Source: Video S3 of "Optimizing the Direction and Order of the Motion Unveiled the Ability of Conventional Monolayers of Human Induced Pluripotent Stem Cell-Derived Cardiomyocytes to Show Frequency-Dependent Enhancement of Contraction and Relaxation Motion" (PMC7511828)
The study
The authors grow dense monolayers of human iPSC-derived cardiomyocytes (iCell Cardiomyocytes 2) on a 64-electrode array, record field potentials and cell motion together, and test how pacing site and oxygen supply affect contraction and relaxation.

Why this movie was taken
It shows a sheet paced through a pair of neighbouring electrodes near the "maximum relaxation region" (MRR), chosen from its unpaced beating, for comparison with spontaneous beating and pacing elsewhere (Edge). Single panel: grey phase-contrast image with a colour overlay of motion speed from motion vector analysis; no colour scale is visible. The 8 × 8 dark squares are the electrodes. The matching figure used 95% O2 + 5% CO2 and 1 Hz pacing. Imaging was at 150 frames per second over about 1,365 × 1,365 µm; playback speed is not stated, and many frames are repeats.

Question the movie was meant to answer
Where and when does the sheet move during a paced beat, and how does the motion spread?

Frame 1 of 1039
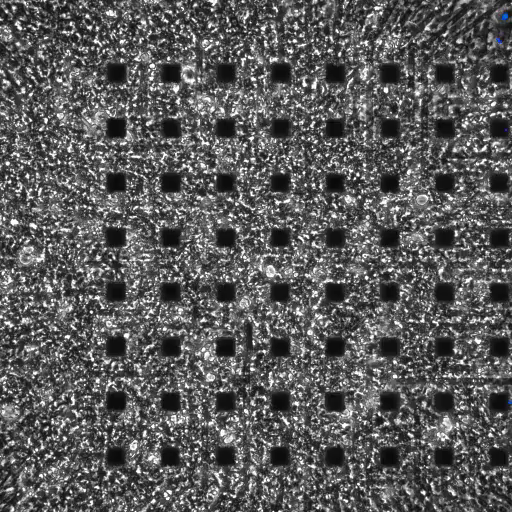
This is a confluent sheet of human iPSC-derived cardiomyocytes lying over an 8 × 8 electrode array, so densely packed that phase contrast shows a continuous granular layer between the electrodes, with few individual cells distinguishable and only scattered rounded cells, probably dead or loosely attached.

In such sheets, a depolarised cell passes current to its neighbours through gap junctions. Each action potential opens L-type calcium channels, calcium release from the sarcoplasmic reticulum amplifies the signal, and myosin pulls on actin. Relaxation follows as SERCA and the sodium-calcium exchanger clear the calcium. Because the cells adhere to each other and to the substrate, each region's movement also depends on its neighbours' pull and on elastic recoil.

Pacing near the MRR should impose the starting point of excitation, testing whether motion follows the electrical wave or the sheet's own mechanics. The overlay reports speed, so both shortening and relaxation can light up, while a held contraction would look still.

Now the sheet is almost motionless, most likely in diastole between beats. Only tiny spots of motion register, along the field edge beside the outermost electrode column; these could be slight residual movement, the earliest motion of a beat, or tracking noise. One frame cannot tell.

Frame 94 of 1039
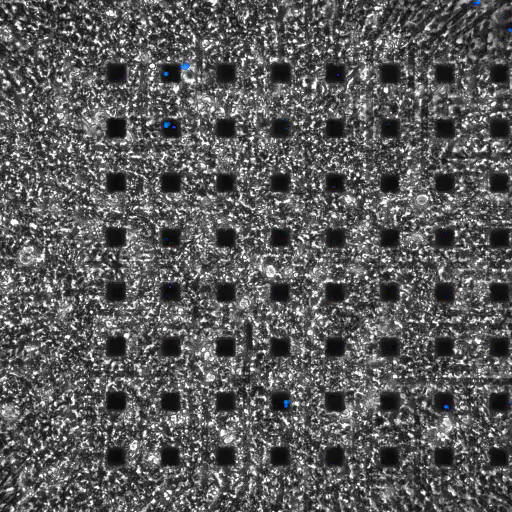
The sheet is still at rest, and no contraction has begun to spread. The granular cell layer between the electrodes keeps its position throughout, and motion registers only as isolated specks that come and go without growing or passing to neighbouring cells.

Most specks lie on the electrodes, where opaque metal gives the tracker little texture to follow, so they are probably noise. That makes noise the likelier reading of the first frame's edge spots too, rather than the start of a beat. One speck next to a rounded cell in the top electrode row could be that loose cell shifting, but it stays local.

The stillness fits diastole: cytosolic calcium is probably low, so troponin and tropomyosin keep most myosin off actin. A held contraction would also look still, and only the next movement can separate the two. Neither a stimulus nor electrical activity is visible here, so the pacing site cannot yet be read from the motion.

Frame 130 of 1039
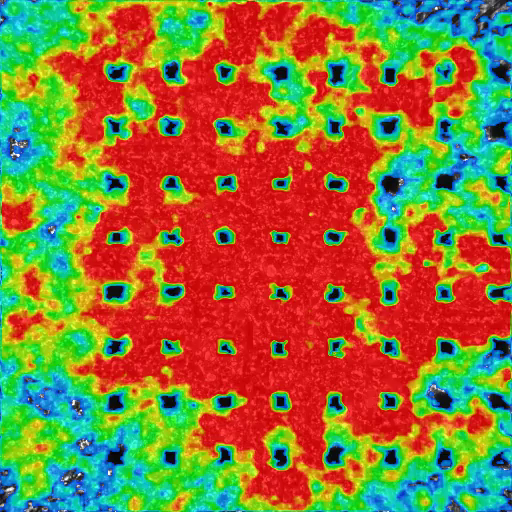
The sheet contracts. It goes from rest to moving over about 97% of the field between one distinct image and the next, and the cells are drawn inward by a median of roughly 0.9 µm, toward a focus between the fifth and sixth electrode columns near the third and fourth rows. This inward shift away from long-held resting positions fits shortening, probably as calcium rises across the coupled cells and myosin pulls, and not release from a held contraction.

Cells across the middle of the array move fastest, with an extension through the lower-middle rows to the outermost column. The pocket around the outer electrodes of the third row hardly shifts (about 0.2 µm), yet its cells crowd closer together. It therefore looks like a place where opposing pulls nearly balance, more than tissue that fails to shorten. The gaps on the electrodes are tracking failures.

In other iPSC-cardiomyocyte monolayers excitation travels at about 9–20 cm/s (PMC7844414, PMC5570338) and would cross this field in about 7–15 ms, one or two camera frames. The whole field starts within a single image step, so no front can be seen. The focus shows where forces meet, not where excitation began, and the pacing site stays unidentified.

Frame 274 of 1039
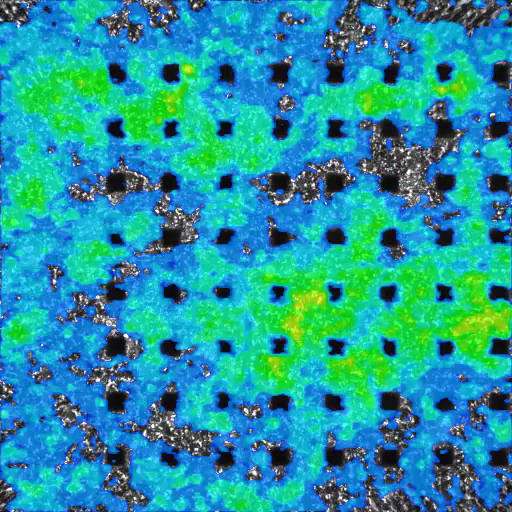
The sheet completes its shortening and begins to lengthen, with regions trading pull as it does so. Net inward displacement deepens until about frame 185, when the field has lost about 0.5% of its area and cells sit a median of roughly 1.3 µm from rest, some about 3 µm. It then eases slowly, and about half of the area loss has been recovered by frame 274.

Speed does not follow shortening alone. After the first burst the central cells move again, but mainly sideways: first drawn about 1.5 µm toward the outer columns, they swing back through their starting line to a similar distance on the other side by about frame 247, while remaining compacted. Over this time the cells of the upper rows on the opposite side stay strongly drawn in, while those near the outer column in the fifth to seventh rows are already releasing. The central motion is therefore mostly a tug-of-war between regions, not simple shortening or recoil.

At the speed minimum, near frames 225–239, about 60% of the field still moves. Motion then builds in the fifth to seventh rows near the outer column, spreads toward the centre and rises separately beside the first two rows on the opposite side, as cells there return outward.

Falling calcium, through SERCA and sodium-calcium exchange, would let cross-bridges detach and stretched connections recoil. These separate patches suggest uneven mechanics, not one travelling front.

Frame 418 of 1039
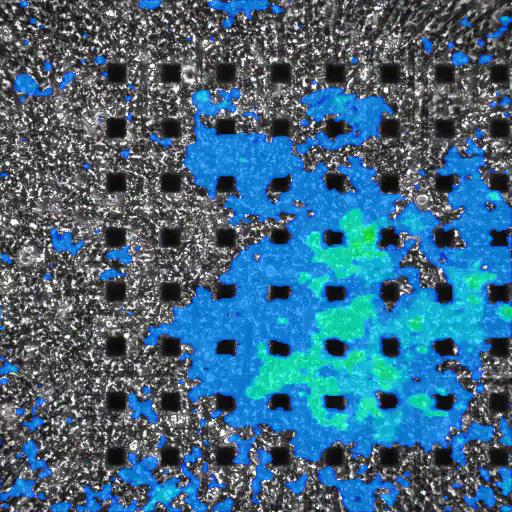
The sheet relaxes, swings past its resting shape and comes back. Speed is highest as the cells between the fifth and sixth electrode rows, near the middle columns, pass through their resting positions at about frames 311–327. The focus then shifts about one row, toward the seventh. Around frames 359–375 the field is stretched by about 0.15–0.2% beyond rest, with central cells about 1.3 µm too far toward the outer columns. The brief slowing is this turning point, and the partial revival is the return to rest, not another beat.

The overshoot is uneven. Cells on the inner side of the centre are stretched, while those around the sixth and seventh rows are crowded together again. Elastic recoil carrying the centre across is one explanation; late-shortening or slowly relaxing cells in those lower rows, pulling it over, is another. The movie does not measure force or calcium to separate them.

The far side then falls still while the central and outer-column cells keep creeping. Those cells had overshot by about 1.3 µm, against about 0.4 µm for the cells that are now still, so they mainly have farther to return.

This fast central patch is a better MRR candidate than the outer rows, though the MRR was defined during unpaced beating.

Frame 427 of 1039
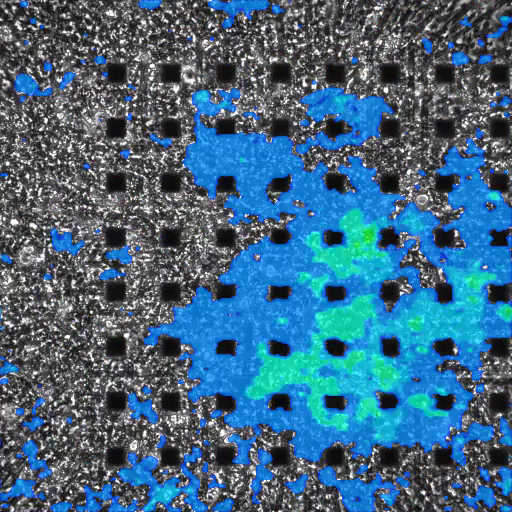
The sheet shows no new movement here. It is still in the tail of what is probably relaxation, with the central and outer-column cells creeping while most cells on the opposite side are nearly still. Even the smallest isolated patches keep the same outline and speed, which living, recoiling tissue would hardly do, so this is almost certainly a repeated video frame. It should not be read as a pause in relaxation or as a steady rate of lengthening, and it adds no evidence about calcium removal, cross-bridge detachment or the MRR's position.

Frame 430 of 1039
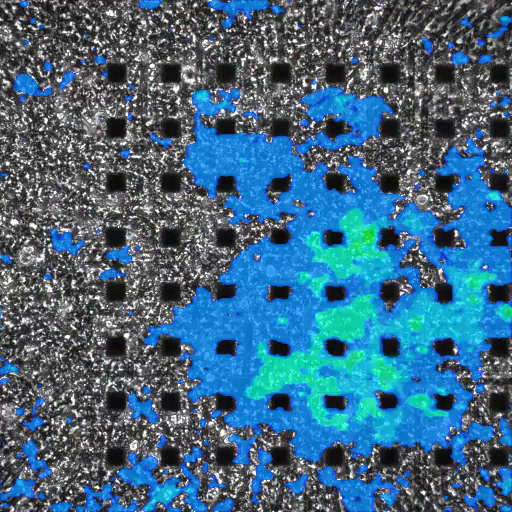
The sheet shows no new movement: the central and outer-column cells are still caught in the tail of relaxation, while most cells on the opposite side have settled. Every patch of motion, down to the smallest isolated ones, keeps its outline and speed, so this is the same moment of the beat repeated in the video, not cells creeping at a constant rate.

The hold therefore says nothing about how long calcium removal, cross-bridge detachment or elastic recoil takes. The regional difference still stands, with the centre and outer side moving after the opposite side has nearly stopped. It fits the larger distance those cells had been carried past rest, although a somewhat slower local relaxation is not excluded.

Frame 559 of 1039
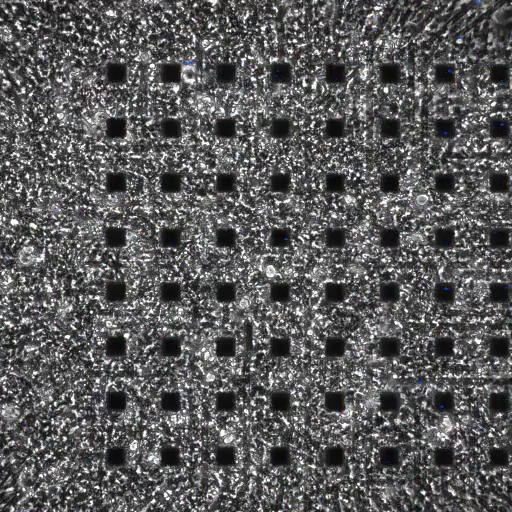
The sheet has come back to rest, completing one contraction-relaxation cycle: the cells regain the positions they held before the beat to within about 0.1 µm. The broad creep of the central and outer-column cells dies out, and the last clear patch to move lies between the fifth and sixth electrodes of the fourth row, where speed was already among the highest. Soon after, almost every cell is still, and the stillness lasts. That patch may have relaxed last, or simply have been moving fast enough to stay above the display threshold longer.

Regaining the starting shape, with no lasting shift of the sheet, fits elastic recoil of an attached layer and diastole, with cytosolic calcium probably low again and few cross-bridges attached.

Later, specks on the electrodes, at a field corner and beside the rounded top-row cell flare together for one image and vanish without recruiting the layer between them. They are not a new beat and do not reveal the pacing site.

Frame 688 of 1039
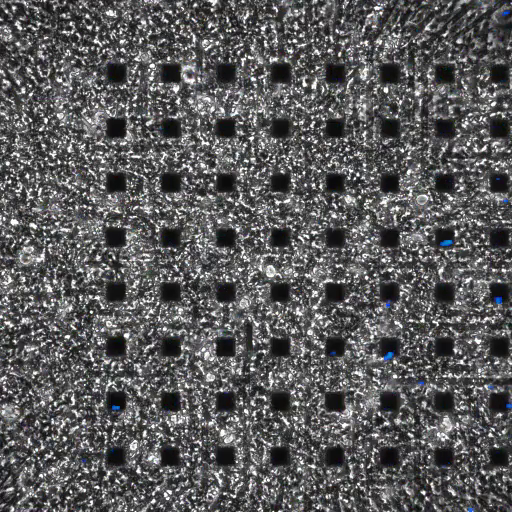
The sheet stays in what is most likely diastole. The cells between the electrodes hold their positions and no motion spreads from one neighbour to the next, so no new contraction is visible. Cytosolic calcium is probably low and few cross-bridges are cycling, although the overlay measures neither.

Midway, small patches appear at a field corner, around the electrodes, along the field margin and beside two rounded cells, then mostly vanish together. A coupled beat would recruit the continuous layer, so a slight disturbance or tracking noise is likelier.

The rounded cell in the top electrode row differs, because motion registers beside it through most of the interval, with a short pause. Yet the cell keeps its place and shows no measurable drift. It may be rocking slightly, as a weakly attached cell would, or its bright rim may simply be flickering.

The last specks lie mostly on or beside outer and lower electrodes. They could precede a beat, but their separateness favours noise, and the pacing site remains hidden.

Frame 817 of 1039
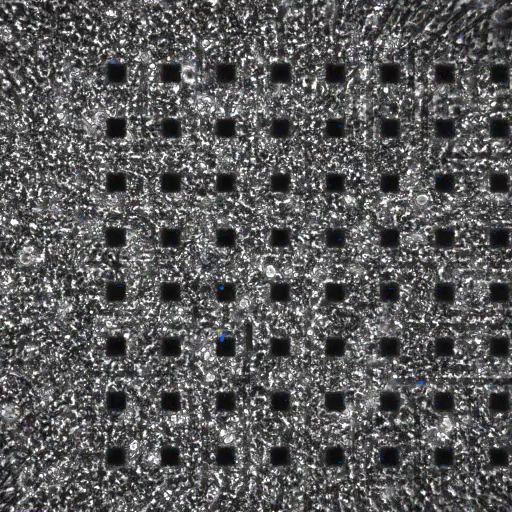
The sheet remains in what is most likely diastole, with no contraction spreading through the coupled layer. The specks seen on the outer and lower electrodes in the last note vanish early without recruiting neighbours, so they were not the start of a beat.

Two larger flares follow, one on the outer and lower electrodes and, late in the interval, one scattered over electrodes across the whole array. Each lasts a single image and leaves the cells between the electrodes almost untouched. Living muscle around the electrodes would have to move too, so these are most likely tracking noise on the dark metal, not muscle responding to a pacing pulse.

Between them the rounded cell in the top electrode row registers motion again after a pause, and cells or debris at the field corner, about 0.8 mm away, light up and quiet over much the same period while the cells between stay still. This is not how a conducted beat would look. A slight fluid movement or vibration could disturb both places, though coincident tracking noise is possible.

Resting cells probably keep cytosolic calcium low until the next excitation. Nothing yet shows when that comes or where the pacing electrodes lie.

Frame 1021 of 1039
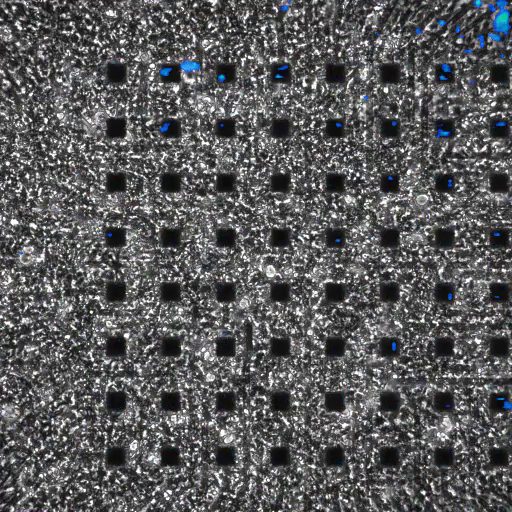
The sheet is still at rest, most likely in diastole, and most of this interval is one held image. Early on, motion registers weakly beside the rounded cell in the top row and at the far field corner. Then both flare, the corner, where the cells or debris look streaked, reaching the highest speed, together with specks on electrodes, mostly in the upper rows and on the outer side. Nearly all the continuous layer between them stays still, and the image does not change after about frame 879.

The rounded cell, the corner and the electrodes have flared together several times since the beat without a contraction following. That makes the corner an unlikely first site of a new beat, and favours a slight fluid movement, vibration or shared tracking noise. None of these can be told apart here, because the rounded cell keeps its place throughout.

No second beat has followed, and the quiet is already longer than the beat itself. The sheet has thus shown one contraction-relaxation cycle, with regional differences that fit uneven mechanics, but neither the pacing site nor the path of excitation.

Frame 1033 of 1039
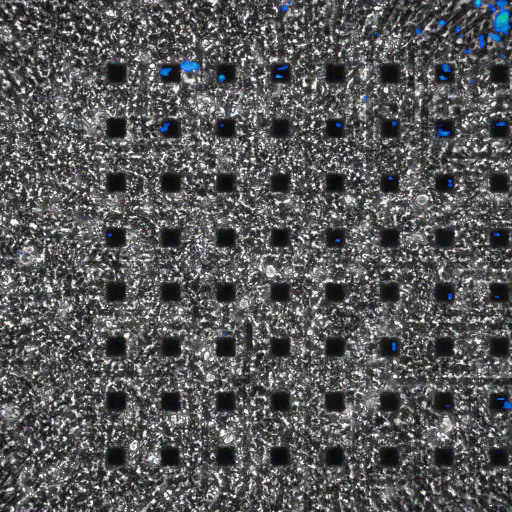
The sheet shows no new movement: it is still at the same moment of what is most likely diastole, with the continuous cell layer quiet and no contraction spreading through it. The motion beside the rounded cell in the top row, at the far field corner and on the electrodes keeps the same outline and speed. Drifting cells or a growing beat would not do this, so it is the same image repeated.

The hold therefore does not mean that the corner cells are moving steadily, and it adds nothing to the length of diastole or the interval between beats. The corner's earlier flares faded without a beat, so this one is probably the same kind of local disturbance or tracking noise, although the next real moment is not shown.

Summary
The sheet works as coupled muscle. In such cells, excitation passes through gap junctions, calcium rises, myosin shortens the cells, and calcium removal plus elastic recoil restores their length. The overlay gives speed; the direction of movement comes from following the cell texture beneath it. Calcium, voltage and force are inferred.

The cells are still at frames 1–94, most likely in diastole. By frame 130 almost the whole sheet is moving inward, fastest across the middle. Shortening is deepest near frame 185, when the field has lost about 0.5% of its area, and about half of that is recovered by frame 274. The sheet passes its resting shape near frames 311–327, is slightly stretched (0.15–0.2%) around frames 359–375, and returns. The centre and outer side are last to settle (frames 418–430), and by frame 559 the cells are back where they began. It stays quiet to the end, apart from specks and local flicker. Frames repeat and playback speed is unknown, so times are not given; shortening takes roughly the first fifth of the beat.

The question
The movie answers this partly. Nearly every cell starts within one image step, drawn toward a focus between the fifth and sixth columns near rows three and four. Motion then shifts between regions: the centre swings sideways, the outer lower rows release early, and lengthening peaks in the fifth and sixth rows. This fits pulls between regions better than a travelling electrical front, which at 9–20 cm/s (PMC7844414, PMC5570338) would cross within one or two camera frames.

It does not show where excitation starts. An overlay-free companion movie labelled as MRR pacing (Video S5) shows the same sheet and the same shortening and overshoot; sampled more finely, it still starts everywhere at once. In the unpaced heat map (S2) lengthening also peaks in rows five and six, supporting that patch as the MRR, but the stimulus is never visible. S5 repeats its beat every one and a half beat-lengths; here none follows for more than twice a beat-length, so steady 1 Hz pacing is not shown.

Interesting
First, relaxation overshoots. The central cells go about 1.3 µm past rest while the cells of rows six and seven are crowded again. Recoil, or late-shortening or slow-relaxing cells in those rows, could do this. I am confident of the overshoot, less of the cause. Calcium imaging with traction or strain maps would separate these.

Second, the pocket near the outer electrodes of the third row barely shifts at frame 130 although its cells crowd together. It is probably a balance point between opposing pulls; anchoring may contribute. Traction force microscopy and sarcomere staining would test it.

Third, the rounded cell, a distant corner and electrodes flare together while cells between them stay still (frames 537, 601 and 879 on). No beat follows the first two of these flares, and similar flicker appears in the Edge-paced and unpaced heat maps. Slight fluid movement, vibration or tracking noise is likelier than excitation. Tracer beads and a beat-blocked sheet would distinguish these.

